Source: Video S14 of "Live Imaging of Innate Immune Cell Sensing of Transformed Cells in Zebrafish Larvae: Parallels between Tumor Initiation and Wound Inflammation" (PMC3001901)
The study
The authors film innate immune cells in the skin of living zebrafish larvae, near cells that express a cancer-causing gene or near wounds, and test what signals affect immune cell behaviour. Some experiments use chimeric larvae, made by transplanting about 50 cells from one early embryo into another.

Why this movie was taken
It is the control without oncogene for the transplantation experiments. Donor embryos were injected with a GAP43-eGFP construct, and their cells were transplanted at 4-5 h after fertilization into LysC:DsRed hosts. Green (label GAP43-GFP) marks the donor-derived cells, which carry the fluorescent protein alone. Red (label LysC::DsRed) would mark host lysozyme C-positive leukocytes, largely neutrophils. Larvae with superficial green clones were chosen for imaging at 3 days after fertilization, anaesthetised and mounted on their sides. Confocal microscopy, single panel, 1 frame per min; the printed clock runs from 0 to 90 min. A scale bar is drawn; its length is not stated for this movie (50 µm in the related figure).

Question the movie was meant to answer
How do host leukocytes, if any are in view, behave around transplanted cells that express only the fluorescent protein?

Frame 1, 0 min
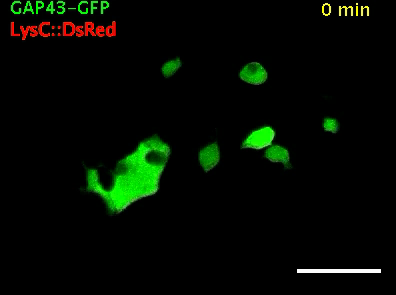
This is the skin of a living 3-day-old chimeric larva, where donor-derived cells sit among unlabelled host cells. At this age zebrafish epidermis is a thin, two-layered epithelium, patrolled by leukocytes; neutrophils can crawl through the tissue within minutes toward cues such as hydrogen peroxide and chemokines from damaged cells. The donor cells carry only GAP43-GFP, so this control asks whether being transplanted, or making a fluorescent membrane-targeted protein, is enough to draw host leukocytes, which LysC:DsRed would reveal.

At the start, the donor descendants form a scattered clone: one broad, angular patch and about six smaller, separate cells, two of them touching. Dispersal among host cells during morphogenesis probably explains this mosaic. Their brightness differs, probably because injected construct was inherited unequally. GFP fills the profiles rather than only outlining them, perhaps because the optical plane grazes flat membranes or because expression is strong. The dark areas within the patch could be nuclei, vacuoles or gaps occupied by unlabelled host cells; this frame cannot separate these, nor show whether the patch is one cell or several.

No DsRed-positive leukocyte is detectable, so the clone begins without visible neutrophil contact. Unlabelled macrophages could still be present.

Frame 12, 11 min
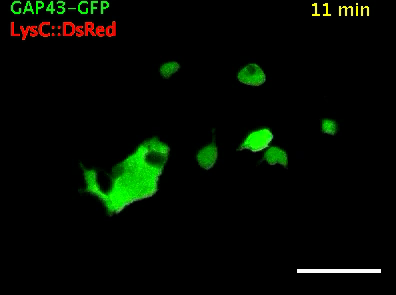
The donor cells hold their places in the skin while remodelling their edges, as live, attached cells do. Their arrangement is unchanged, and the slight displacement they all share is drift of the larva, not migration. The cell beside the large patch draws in its pointed lower end over the first six minutes or so and becomes rounder, while the thin process at its opposite pole, barely detectable at the start, becomes clearer. The brightest cell's tapered tip becomes finer and longer, and its neighbour develops a notch and a faint projection. Local actin assembly and actomyosin contraction probably drive these changes, though a small focal shift could also bring existing processes into view.

The large patch keeps its outline and its dark oval, so that oval is a stable feature, such as a nucleus or a lasting gap. No donor cell visibly blebs or fragments, and still no DsRed-positive leukocyte appears: eleven minutes pass without detectable neutrophil recruitment.

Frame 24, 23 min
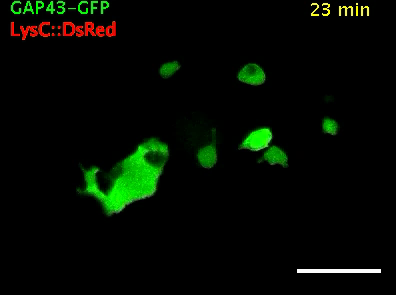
The donor cells stay settled in the skin, with no migration, division or fragmentation over these twelve minutes, as expected of cells held in place by their neighbours. The cell beside the large patch keeps its single process, which looks somewhat thicker and more continuous, while the neighbour of the brightest cell retains its notch and shows a clearer short projection. Some slow edge remodelling may be continuing.

From about 15-17 min, a very faint, broad GFP-positive area emerges above the process-bearing cell and a dim spot near the outermost small cell. Both persist without moving, so they are probably weakly labelled donor cells at another depth, revealed by slight focal drift. That drift weakens the earlier case for active process growth.

The large patch's oval is dim rather than black, unlike the gap beside its arm: a nucleus or vacuole fits the oval, unlabelled host tissue the gap. No DsRed-positive leukocyte has appeared by 23 min.

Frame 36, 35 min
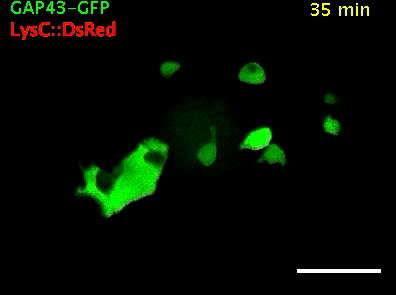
The clone remains settled, and no DsRed-positive leukocyte has come near it by 35 min, so neither being transplanted nor making GAP43-GFP has visibly drawn neutrophils.

The main change is in how much of the clone is visible. The very faint GFP-positive area strengthens unevenly and now spreads around the process-bearing cell as a broad, rounded haze, while the dim spot near the outermost cell becomes a distinct small profile. Both emerge in place, which favours slow focal drift into donor tissue at another depth over cells crawling in. The haze could be a flat surface keratinocyte lying over or under the smaller cell, or out-of-focus light.

The process-bearing cell tapers more toward its process, and the brightest cell's neighbour looks more pointed; modest remodelling or the same drift could explain either.

The space beside the large patch's arm now holds dim GFP and looks more enclosed, so my earlier reading of it as unlabelled host tissue is less secure: it may be a thin or nucleus-containing part of a donor cell.

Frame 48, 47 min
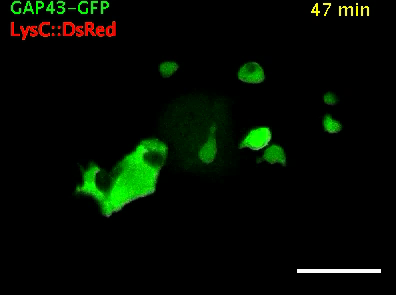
The donor cells remain settled while one of them slowly changes, and host neutrophils still show no visible response: no DsRed-positive cell has entered the field by 47 min.

The process-bearing cell changes most. Its rear edge and the tip of its process both advance by about 2 µm, if the bar is 50 µm, while the body loses GFP and the process gains it. The base of the process thickens, so the two now merge in a smooth taper. The other donor cells do not share this shift. Slow actomyosin-driven movement along the cell's axis could produce it, but so could the focal plane sliding through a tilted cell, and the movie cannot separate the two. The lower of the two outermost cells becomes more elongated. None of them travels away from its neighbours.

The faint GFP-channel area around the process-bearing cell has grown about fourfold since 23 min around a fixed centre and now spans roughly 45-50 µm, with a fuller rounded border. A flat cell already in the plane would not widen like this. A plane slowly cutting further into a domed structure would, whether that is weakly labelled donor tissue or something autofluorescent beneath the skin.

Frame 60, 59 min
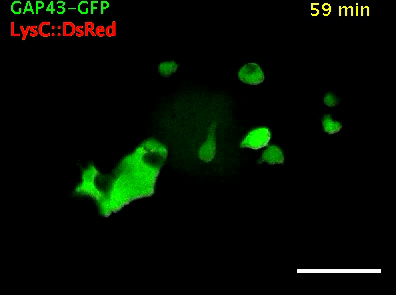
The donor cells remain anchored in the skin, and an hour has now passed with no DsRed-positive leukocyte reaching them. In wounded skin, the first inflammatory cells typically arrive within minutes (PMC3629559), so these cells are probably not releasing a strong damage-type signal. With no labelled neutrophil in view, however, the movie cannot show one meeting a donor cell and ignoring it.

Small shape changes continue without travel. The brightest cell's neighbour loses its pointed lower corner and looks rounder, mostly in the last two minutes, so brief edge retraction or a focal shift could explain it. The lower outermost cell becomes more notched, while the process-bearing cell keeps its smooth taper as its body goes on dimming.

The large patch retains its oval and its dim space beside the arm, and the arm is still continuous with the main body. The faint GFP-channel area dims briefly at 57-58 min but recovers, ending slightly larger than at 47 min. Its growth has slowed, and a donor cell at another depth, out-of-focus donor tissue and an autofluorescent structure all remain possible.

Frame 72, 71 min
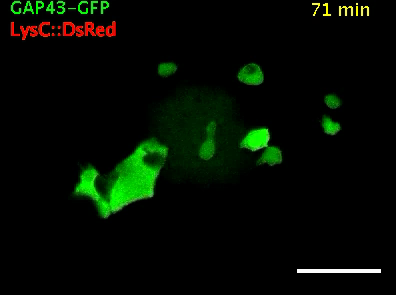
Two host leukocytes now cross the clone and leave without stopping, the first DsRed-positive cells to appear. The brighter, probably a neutrophil, shows as a speck at 60 min, passes between the two uppermost donor cells and crosses the edge of the faint GFP area at 63-64 min. By 65 min it is about 9 µm from the large patch, its closest approach, with a broad, lobed front and a knobbed tail: a polarised crawling cell, probably driven by actin assembly in front and myosin contraction behind. If the bar is 50 µm, it covers about 10-22 µm/min up to 66 min, then slows to about 5 µm/min as its front splits and turns away. It is last seen at 69 min, well inside the field, so it probably changed depth.

A dimmer leukocyte emerges at 63 min close to where the first appeared and passes the uppermost small cell, fading by 68 min. It may lie deeper, or belong to a leukocyte type that makes less LysC. The shared entry point, three minutes apart, hints at a common route through the tissue.

Neither lingers at, visibly touches or engulfs an in-focus donor cell, which suggests passage rather than attraction. The donor cells stay put; the process-bearing cell's tip becomes knobbed, and a faint seam begins to show between the large patch's arm and main body.

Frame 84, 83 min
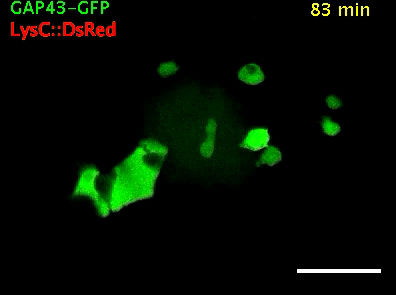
The donor cells stay anchored and intact, and no DsRed-positive leukocyte returns in the twelve minutes after the two passers-by left. The brief visit therefore did not build into visible recruitment, as one would expect if the clone were releasing a sustained attractant. Neutrophils outside the imaged depth cannot be excluded.

In the large patch, the seam between the arm's base and the main body deepens steadily as the GFP bridging them falls. The patch may therefore be two abutting donor cells whose boundary is coming into the focal plane, or cells slowly losing contact. A finer dark crease beside the oval, seen on and off since about 25 min, shows again without a clear trend.

The process-bearing cell's body becomes slimmer and dimmer while the end of its process widens and brightens, giving a lopsided dumbbell. Since the start, the process has gained less than half the GFP that the body has lost, and other donor cells have dimmed much less. Cytoplasm moving into the process cannot account for all of this unless part of the cell has also left the focal plane, so drift is at least as likely as actomyosin squeezing. Division is unlikely, because the shape developed from a long-standing process rather than from a rounded mitotic cell.

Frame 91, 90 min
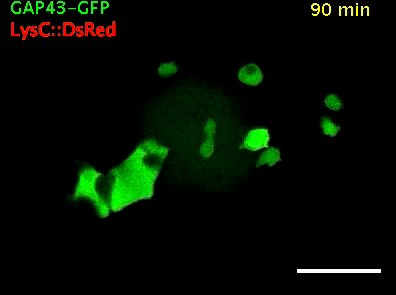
The clone ends the movie settled, intact and unattended: no DsRed-positive leukocyte appears in the last seven minutes. Over 90 min, the only visible visitors were the two that passed through from 60 to 69 min, so labelled leukocytes could reach this skin but did not gather at the donor cells. In this larva, transplantation plus GAP43-GFP was therefore not enough to cause sustained recruitment. One field and two brief passages cannot exclude weak attraction, or responses by unlabelled macrophages.

Most donor cells make only small edge changes. The brightest cell's neighbour regains a small pointed corner, as local protrusion or slight focal drift would do. The process-bearing cell keeps its dumbbell shape without separating, which still argues against division.

The seam at the base of the large patch's arm deepens further, so it is a progressive change rather than a flicker. It still fits either two cells whose boundary is coming into focus or a loosening contact. The broad faint GFP-channel area widens a little more, to nearly 70 µm across, as a plane cutting deeper into a domed structure would make it do.

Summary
Larval zebrafish skin is a thin living epithelium in which attached cells hold their places while motile leukocytes patrol. In this chimera, donor cells carrying only GAP43-GFP form a scattered clone among unlabelled host cells. From 0 to 90 min they keep their arrangement, and none visibly divides, fragments or is engulfed. Their visible shapes change slowly. The cell beside the large patch shows a clear process by 23 min, a smooth taper at 47 min and a dumbbell by 90 min; remodelling may contribute, but focal drift is at least as likely. Faint profiles emerging in place from about 15 min support such drift. A seam at the base of the large patch's arm deepens from about 70 min.

No DsRed-positive leukocyte is visible for the first hour. From 60 to 69 min, two pass through. The brighter, probably a neutrophil, has a lobed front and knobbed tail, comes within about 9 µm of the large patch, slows, turns and disappears; the dimmer, visible at 63-68 min, emerges close to where the first appeared. Neither lingers, and none returns by 90 min. Lasting recruitment therefore does not develop, as expected if these cells release no strong, sustained attractant.

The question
The movie answers this partly. Host leukocytes are rare around these donor cells, and the two that appear pass by without stopping, clustering, or visibly touching or engulfing an in-focus donor cell. The frames from 60 to 69 min show the visit; all others show no leukocytes. The passage shows that labelled leukocytes can reach this skin and be detected there. By contrast, the study's oncogene clones in Videos S2B and S13A have DsRed-positive leukocytes in view throughout, often on the oncogene-expressing cells; those larvae were not matched transplants, so the contrast is only qualitative. In this larva, transplantation plus GAP43-GFP was not enough for sustained recruitment. Two brief passages in one field cannot exclude weak attraction, and contact above or below the imaged plane cannot be judged. Unlabelled macrophages or leukocytes outside the imaged depth would be missed.

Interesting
1. The process-bearing cell becomes a dumbbell between 23 and 90 min without separating. Its body loses about three-quarters of its GFP while the process gains only about half of what is lost, and other donor cells dim by only about a fifth. The cell may be moving or reshaping along its axis, but part of it has probably left the focal plane. I am sure the visible profile changes, but unsure why. Deeper z-stacks with nuclear and F-actin labels would separate remodelling, division and drift.

2. A faint, rounded GFP-channel area widens around that cell, about a fixed centre, from 23 min to nearly 70 µm across at 90 min. A focal plane cutting progressively into a domed structure would do this: weakly labelled or out-of-focus donor tissue, or possibly autofluorescent yolk if the field overlies it. A single flat keratinocyte fits the steady widening poorly. My confidence in any identity is low. Z-stacks, spectral imaging and an uninjected larva would test these.

3. The large patch's arm is continuous with the main body for the first hour, then a dark seam deepens steadily from about 70 to 90 min. They may be adjoining cells whose boundary comes into focus, or cells losing contact. I favour two cells, with moderate confidence. Junction and nuclear markers, or photoconverting one part, would test this.

